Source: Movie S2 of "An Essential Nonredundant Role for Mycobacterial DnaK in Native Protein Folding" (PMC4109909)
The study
The authors use depletion strains, fluorescent fusions and live imaging in Mycobacterium smegmatis to test what the Hsp70 chaperone DnaK does in protein folding and where it is in the cell.

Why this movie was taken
GrpE is a cofactor of DnaK, and GrpE levels are known to alter the oligomeric state of DnaK in E. coli. Here cells carry DnaK fused to mCitrine (yellow, reports where DnaK is) and an anhydrotetracycline (ATc)-inducible GrpE. They were placed on an LB-based agarose pad containing ATc to induce GrpE overexpression. GrpE itself is not labelled with a fluorophore. Single panel: overlay of yellow fluorescence (250 ms exposure) and DIC (grey), in live cells in a 37°C stage incubator. One image every 20 min for 16 h. White bar probably 2 µm, as in the matching figure. The caption names strain MGM6010, but the main text gives MGM6016 for this experiment; the caption number is probably an error.

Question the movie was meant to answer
Does GrpE overexpression affect the distribution of DnaK in the cells, and if so how and when?

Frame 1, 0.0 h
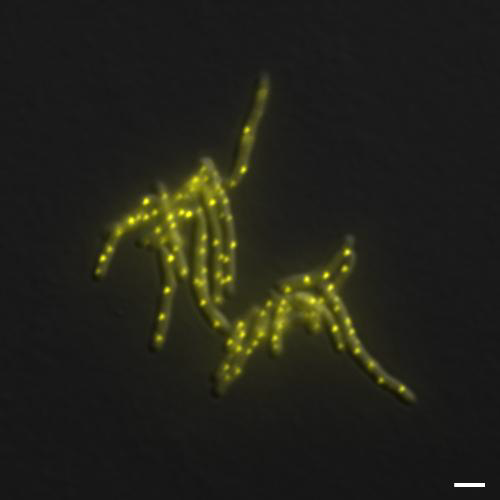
These Mycobacterium smegmatis cells hold DnaK in two pools at the start: many compact foci strung along each rod, and a weaker diffuse pool filling the cytoplasm between them. The DnaK–mCitrine foci lie at irregular intervals along the cell bodies rather than only at the poles, and several tips look comparatively dim. The rods are intact and lie in a small clump, as mycobacteria often do.

DnaK is an Hsp70: with ATP bound it takes and releases unfolded segments of client proteins quickly. In other bacteria, DnaJ-stimulated ATP hydrolysis locks it onto the client, and GrpE then ejects the ADP so that ATP rebinds and the client is freed. GrpE therefore helps set how long DnaK stays bound, and in E. coli its level also alters DnaK oligomerization.

The foci could be DnaK gathered on clients or small aggregates, DnaK oligomers, or assemblies favoured by the mCitrine tag; one frame cannot separate these. ATc will now induce extra, unlabelled GrpE. If GrpE-sensitive binding or oligomerization holds the foci together, they should dissolve into the diffuse pool as GrpE accumulates. This frame probably shows the state before much GrpE has built up, so it serves as the baseline.

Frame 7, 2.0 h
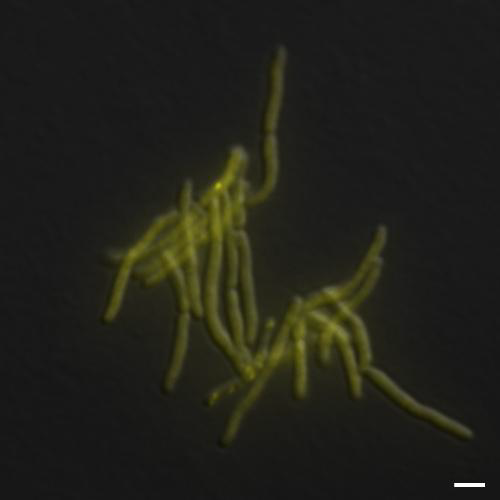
The cells disperse DnaK from foci into the cytoplasm within about two hours, as expected if accumulating GrpE speeds client release or breaks up DnaK oligomers. About 80 distinct foci at the start fall to about 60 by 0.7 h, 34 by 1.0 h and only a few by 2.0 h, leaving DnaK–mCitrine nearly even along the rods. Cells clear at different times: some are uniform at 1.0 h while neighbours still hold several foci, which probably reflects cell-to-cell differences in GrpE induction. One bright focus persists in the upper clump.

A short rod, or rod pair, between the two groups shows another route to beads. Its visible lower part has become nearly even by 1.3 h, yet by 1.7 h it is thin, bent aside and beaded. So abrupt a change suggests collapse or death, with protein condensing, rather than failure to induce GrpE.

The other rods keep elongating, and several show new division boundaries, so dispersal is not a sign of death. Signal per cell dims, but bleaching alone would not selectively erase foci. In the study's companion movies, cells without induced GrpE, and cells given ATc to induce a different protein, keep their foci over the first two hours, so imaging, pad or ATc alone is an unlikely cause.

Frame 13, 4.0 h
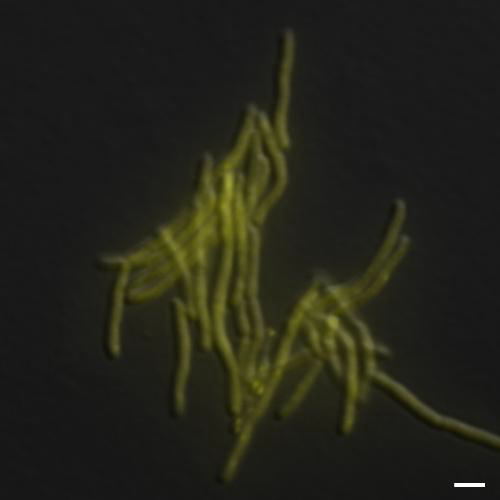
The growing cells keep DnaK dispersed, so the even distribution is a sustained state rather than a brief response to the fresh pad. The last bright focus in the upper clump weakens gradually from 2.3 h and is no longer distinct by about 3.3 h, leaving diffuse DnaK–mCitrine there. The brighter band at 4.0 h probably comes from rods stacking on one another, not from DnaK regathering.

The rods still elongate and divide. A short rod in the lower group swings abruptly aside between 2.3 and 2.7 h, probably after a daughter junction gave way. The uppermost pair breaks apart at about 3.0 h, its daughters' new poles slipping past each other, and a pair below the clump does the same by 3.7 h. Such abrupt snapping is typical of mycobacteria: in M. smegmatis, daughters separate within tens of milliseconds by mechanical fracture (PMC4999543). The daughters show no obvious foci, so growth continues without them, although enough DnaK activity probably remains.

The cells that collapsed between the groups are the exception: they stay thin, keep their beads and show no clear elongation. Their arms only change angle as neighbours grow past, which fits arrested or dead cells and not living ones that resist GrpE.

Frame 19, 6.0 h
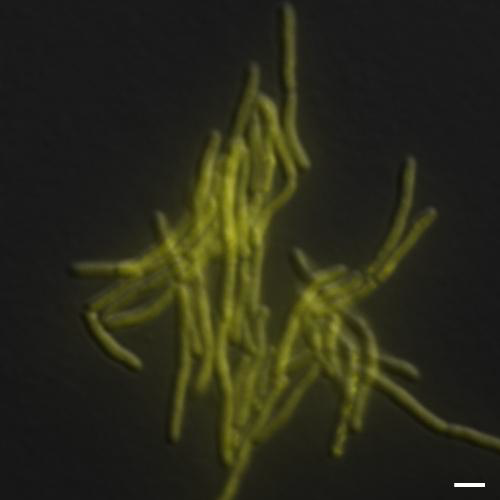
Most cells keep DnaK diffuse while they grow and divide, so dispersal persists through another round of division. Rods lengthen throughout. A long central rod shows a clear new division boundary by 4.7 h, and the uppermost rod and the right-hand pair have boundaries by 6.0 h. A rod at the left edge swings abruptly by 5.0 h, probably after a daughter junction gave way.

One cell breaks the pattern. In the lower right group, a rod that was smooth at 5.3 h carries a string of DnaK–mCitrine foci at 5.7 h, and by 6.0 h looks thinner and beaded. So sudden a change in a single cell suggests collapse or death, with cytoplasm condensing or proteins aggregating, rather than normal reassembly of foci. Loss of GrpE induction is possible but explains the thinning less well.

This repeats what happened between the two groups at 1.3 to 1.7 h, where a nearly even rod also turned thin and beaded within one 20-minute interval. Two such events make collapse the better reading of both: beads in a shrunken cell and foci in a full-width growing cell are probably different states of DnaK.

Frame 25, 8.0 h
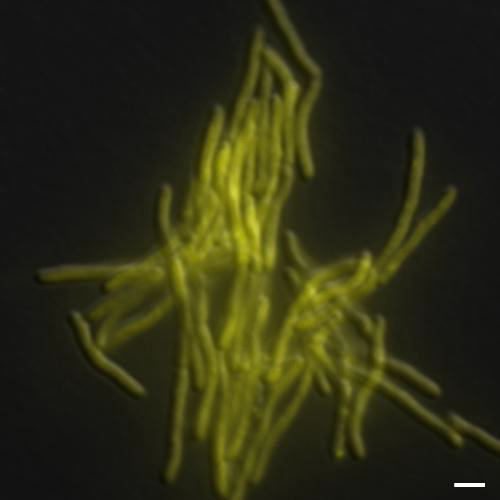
The growing cells keep DnaK dispersed through this interval, so loss of foci remains compatible with sustained elongation and division. Isolated rods, where overlap cannot mislead, stay nearly even: the uppermost pair, the two pointing right and the long lower-right pair all lengthen without regaining clear foci. The long central rods part into upper and lower daughters by 8.0 h. The lower-right pair gives way at about 7.0 h: its poles are offset by then, lie side by side by 7.7 h, and slide further past each other as the daughters grow. The uppermost pair only bends progressively at its boundary, which suggests that the wall there is weakening but still holds.

DnaK–mCitrine looks somewhat brighter, most of all where the clump thickens. Stacking explains much of this, but ongoing synthesis must at least keep pace with bleaching and growth dilution.

The cell that became beaded at 5.7 h keeps its foci and its tip barely advances, while its neighbour lengthens. That strengthens the reading of arrest or death, rather than normal reassembly of foci.

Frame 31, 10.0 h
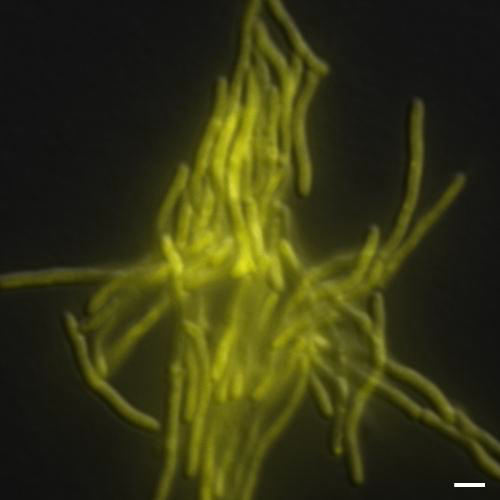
The growing cells still keep DnaK dispersed, ten hours into ATc exposure, which fits continued GrpE induction, although GrpE itself is not measured. Isolated rods at the colony edge lengthen with nearly even DnaK–mCitrine, and none regains the initial string of compact foci. Bright spots among the lower central rods soon resolve into rounded, overlapping cell ends. Stacking and out-of-focus light probably cause much of the clump's growing brightness, so it is poor evidence for rising DnaK per cell.

Division also continues. The uppermost pair, which had only been folding, parts by about 9.3 h: a dark gap opens at the bend from 8.7 h, and the upper daughter's new pole then grows out beyond the lower daughter's end, although the two still touch. The long rod on the left breaks at its upper boundary between 9.7 and 10.0 h, its upper daughter swinging aside, while a lower junction opens more gradually. The lower-right rods lengthen past one another and one gains a clear boundary.

The beaded cell's tip stays put while its neighbour extends by over a micrometre, so its foci still mark an arrested, probably dead cell rather than recovery.

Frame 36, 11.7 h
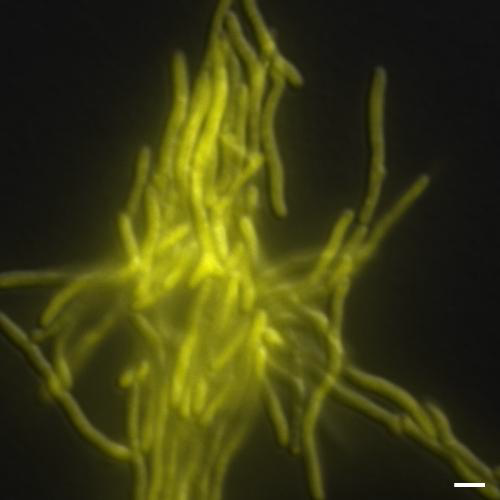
The growing cells still keep DnaK dispersed nearly twelve hours into ATc exposure, through another round of separations. The isolated rods at the colony edge lengthen with smooth DnaK–mCitrine and regain no string of foci, even beside freshly separated poles, so division itself does not visibly regather DnaK here.

Separations come at different speeds. In the lower right, the lower of the two long rods gives way at about 10.7 h and its daughters' new poles then slide side by side. In the parted uppermost pair, the upper daughter's new pole keeps growing outward past its sister, while a neighbouring rod's tip pushes up beneath it and emerges on the far side; the bright crossing is overlap, not a DnaK focus. Inside the clump, another rod folds gradually into a sharp V whose bright apex is probably also overlapping ends. Such hinging suggests that some junctions tear on one side first, as seen in other M. smegmatis cells (PMC4999543).

The beaded cell still does not advance, while both neighbours extend by a micrometre or more. Its foci therefore still mark arrest or death, not recovery of the normal DnaK pattern.

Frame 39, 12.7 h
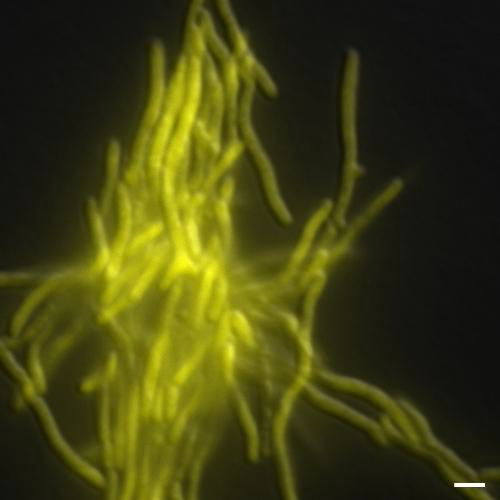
The growing cells still keep DnaK dispersed at 12.7 h: isolated rods stay smooth along their length while they elongate, so nothing suggests that the starting foci are returning in healthy cells.

Division and growth reshape the colony. The V-folded rod parts at its apex by about 12.0 h, and its freed lower daughter, now a short oblique rod, pushes its tip out by about a micrometre toward the long hanging rod. The hanging rod bends midway and its free end swings steadily outward by roughly two micrometres. Pressure from neighbours, a division junction weakening at the bend, or both could explain so gradual a movement. The isolated upright rod separates from its sister at its base: the junction is clear at 12.3 h, and the new pole has slipped alongside by 12.7 h. Higher up, the same rod's small side projection enlarges frame by frame, either an early side branch or another cell's pole slipping out.

The beaded cell's spots look sharper and its tip barely moves while its neighbour lengthens. A rod on the left, under the curved one, turns grainy from about 12.0 h, possibly another cell collapsing rather than rebuilding normal DnaK foci.

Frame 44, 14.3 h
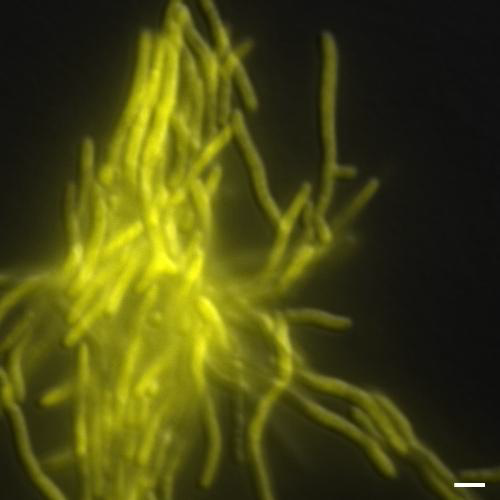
The growing cells still keep DnaK dispersed more than fourteen hours into ATc exposure. Even the poles exposed by two new separations show no distinct foci.

The hanging rod's bend was probably a weakening division junction. It sharpens where the oblique rod's tip presses, then parts by about 13.7 h, so the push may have helped break it. On the right, another rod snaps between 13.0 and 13.3 h, swinging one daughter out almost at right angles, and that daughter keeps lengthening.

The upright rod's side projection lengthens to over a micrometre while the parent stays straight and unbroken at that point. That favours a side branch over a slipped new pole, and diffuse DnaK–mCitrine extends into it.

The beaded cell stays thin and does not advance while its neighbour extends by a micrometre or more, so it still looks arrested or dead. Round spots in the thick clump could be upturned cell ends and do not show that foci are returning.

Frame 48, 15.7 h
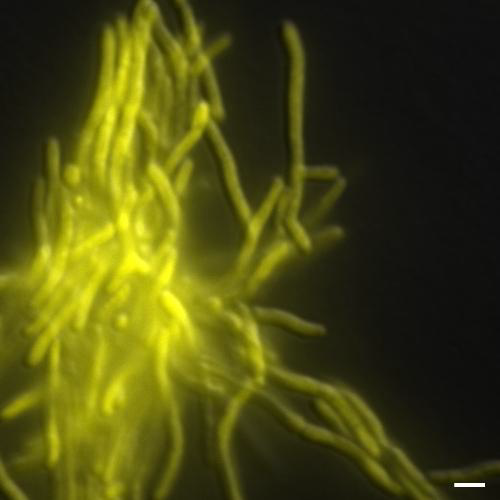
The growing cells still keep DnaK dispersed near the end of the 16 h recording. The lower-right rod pushes its tip more than two micrometres along its neighbour with smooth DnaK–mCitrine. The upright rod's side projection grows by about another micrometre, and its parent stays unbroken, which further supports a true branch, a new growing pole fed from the shared cytoplasm.

The oblique rod slides past the hanging rod's freed end, and its tip brightens from about 15.3 h. The bright region is nearly as wide as the cell, so the tip is probably tilting up or overlapping another cell, though local DnaK enrichment is possible. A smaller, sharper spot in the left of the clump is also unresolved. The beaded cell fades and still does not advance, consistent with death.

Overall, DnaK dispersed within one to two hours of ATc exposure and mostly stayed dispersed during growth. In the study's companion movies, cells without induced GrpE still show foci at about ten hours, though fewer and dimmer, and cells given ATc to induce a different protein keep theirs too. This supports GrpE controlling the foci more strongly than this movie alone, although GrpE itself is not measured.

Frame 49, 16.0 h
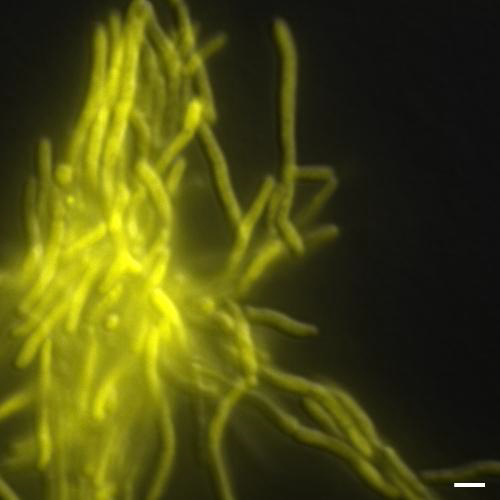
The growing cells keep DnaK dispersed to the end of the recording. Most of the apparent movement is a shared shift of the whole field. Against that shift, a few rod tips at the lower left of the clump advance by only a few tenths of a micrometre, and the upright rod's side branch perhaps does the same. This suggests that growth continues, but no new separation is clear in these 20 minutes.

The isolated rods and the branch keep smooth DnaK–mCitrine. The oblique rod's tip stays bright across nearly its full width, still as expected for a tilted or overlapping end, though local DnaK enrichment remains possible. The small sharp spot in the left of the clump also persists, so it is not momentary noise; it could be a DnaK focus in one cell or debris from a dead one. Neither spot amounts to a return of the many foci seen along each rod at the start.

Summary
DnaK is an Hsp70 chaperone that cycles between holding and releasing unfolded proteins. GrpE couples ADP ejection to client release, in M. tuberculosis as in E. coli (PMC10803776), and in E. coli its level also alters DnaK oligomerization. At 0.0 h these cells keep much of their DnaK–mCitrine in many compact foci along each rod, over a weaker diffuse pool. On ATc, distinct foci fall from about 80 to 34 by 1.0 h and to a few by 2.0 h. The last bright focus in the upper clump is lost by about 3.3 h, leaving DnaK nearly even through the cytoplasm. Growing cells stay that way to 16.0 h while they elongate, divide and snap apart at new poles, so visible foci are not needed for growth here. The clear exceptions are cells that suddenly turned thin and beaded, between the groups at 1.3 to 1.7 h and in the lower right at 5.7 h, and stopped advancing; they were probably dying. Late brightness in the clump comes largely from stacked cells, so it says little about DnaK per cell.

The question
Yes, with one reservation. DnaK distribution clearly changes after cells meet ATc: foci give way to diffuse signal, mostly by 1.3 h, and isolated rods at 6.0, 10.0, 14.3 and 16.0 h remain smooth. The study's companion movies act as controls: cells without induced GrpE keep about 94% of their starting focus density at 2 h and still show foci, fewer and dimmer, at about 10 h, and cells given ATc to induce an aggregation-prone protein keep their foci too. Imaging, the pad or ATc alone is therefore an unlikely cause, and induced GrpE is the best explanation. The reservation is that GrpE is unlabelled here, and that the second control's aggregates could themselves hold DnaK in foci. The movie cannot say whether GrpE shortens client binding or breaks up DnaK oligomers. The crowded clump is unreadable late on.

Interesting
First, neighbouring cells lose foci at different times, between about 0.7 and 3.3 h. Unequal GrpE induction or unequal client load could explain this. I am confident of the spread but not the cause; imaging labelled, functional GrpE together with DnaK would test it.

Second, cells that had become smooth or nearly so turn thin and beaded within one 20-minute interval, then stop advancing: one rod or pair by 1.7 h, another rod by 5.7 h. Proteins may aggregate as the cell dies, or the cytoplasm may condense. I am fairly sure of arrest and unsure of the mechanism; a membrane-integrity dye and an aggregate marker such as labelled ClpB would help.

Third, the upright rod extends a side projection, visible as a bump by 11.3 to 11.7 h, which reaches about 2.5 µm by 16.0 h while its parent stays unbroken there. A true branch would mean a misplaced growth pole, perhaps linked to chaperone imbalance. I am moderately sure, since another cell could emerge from beneath. Labelled Wag31 (the polar growth protein), a membrane dye and branch counts with and without ATc would test this.

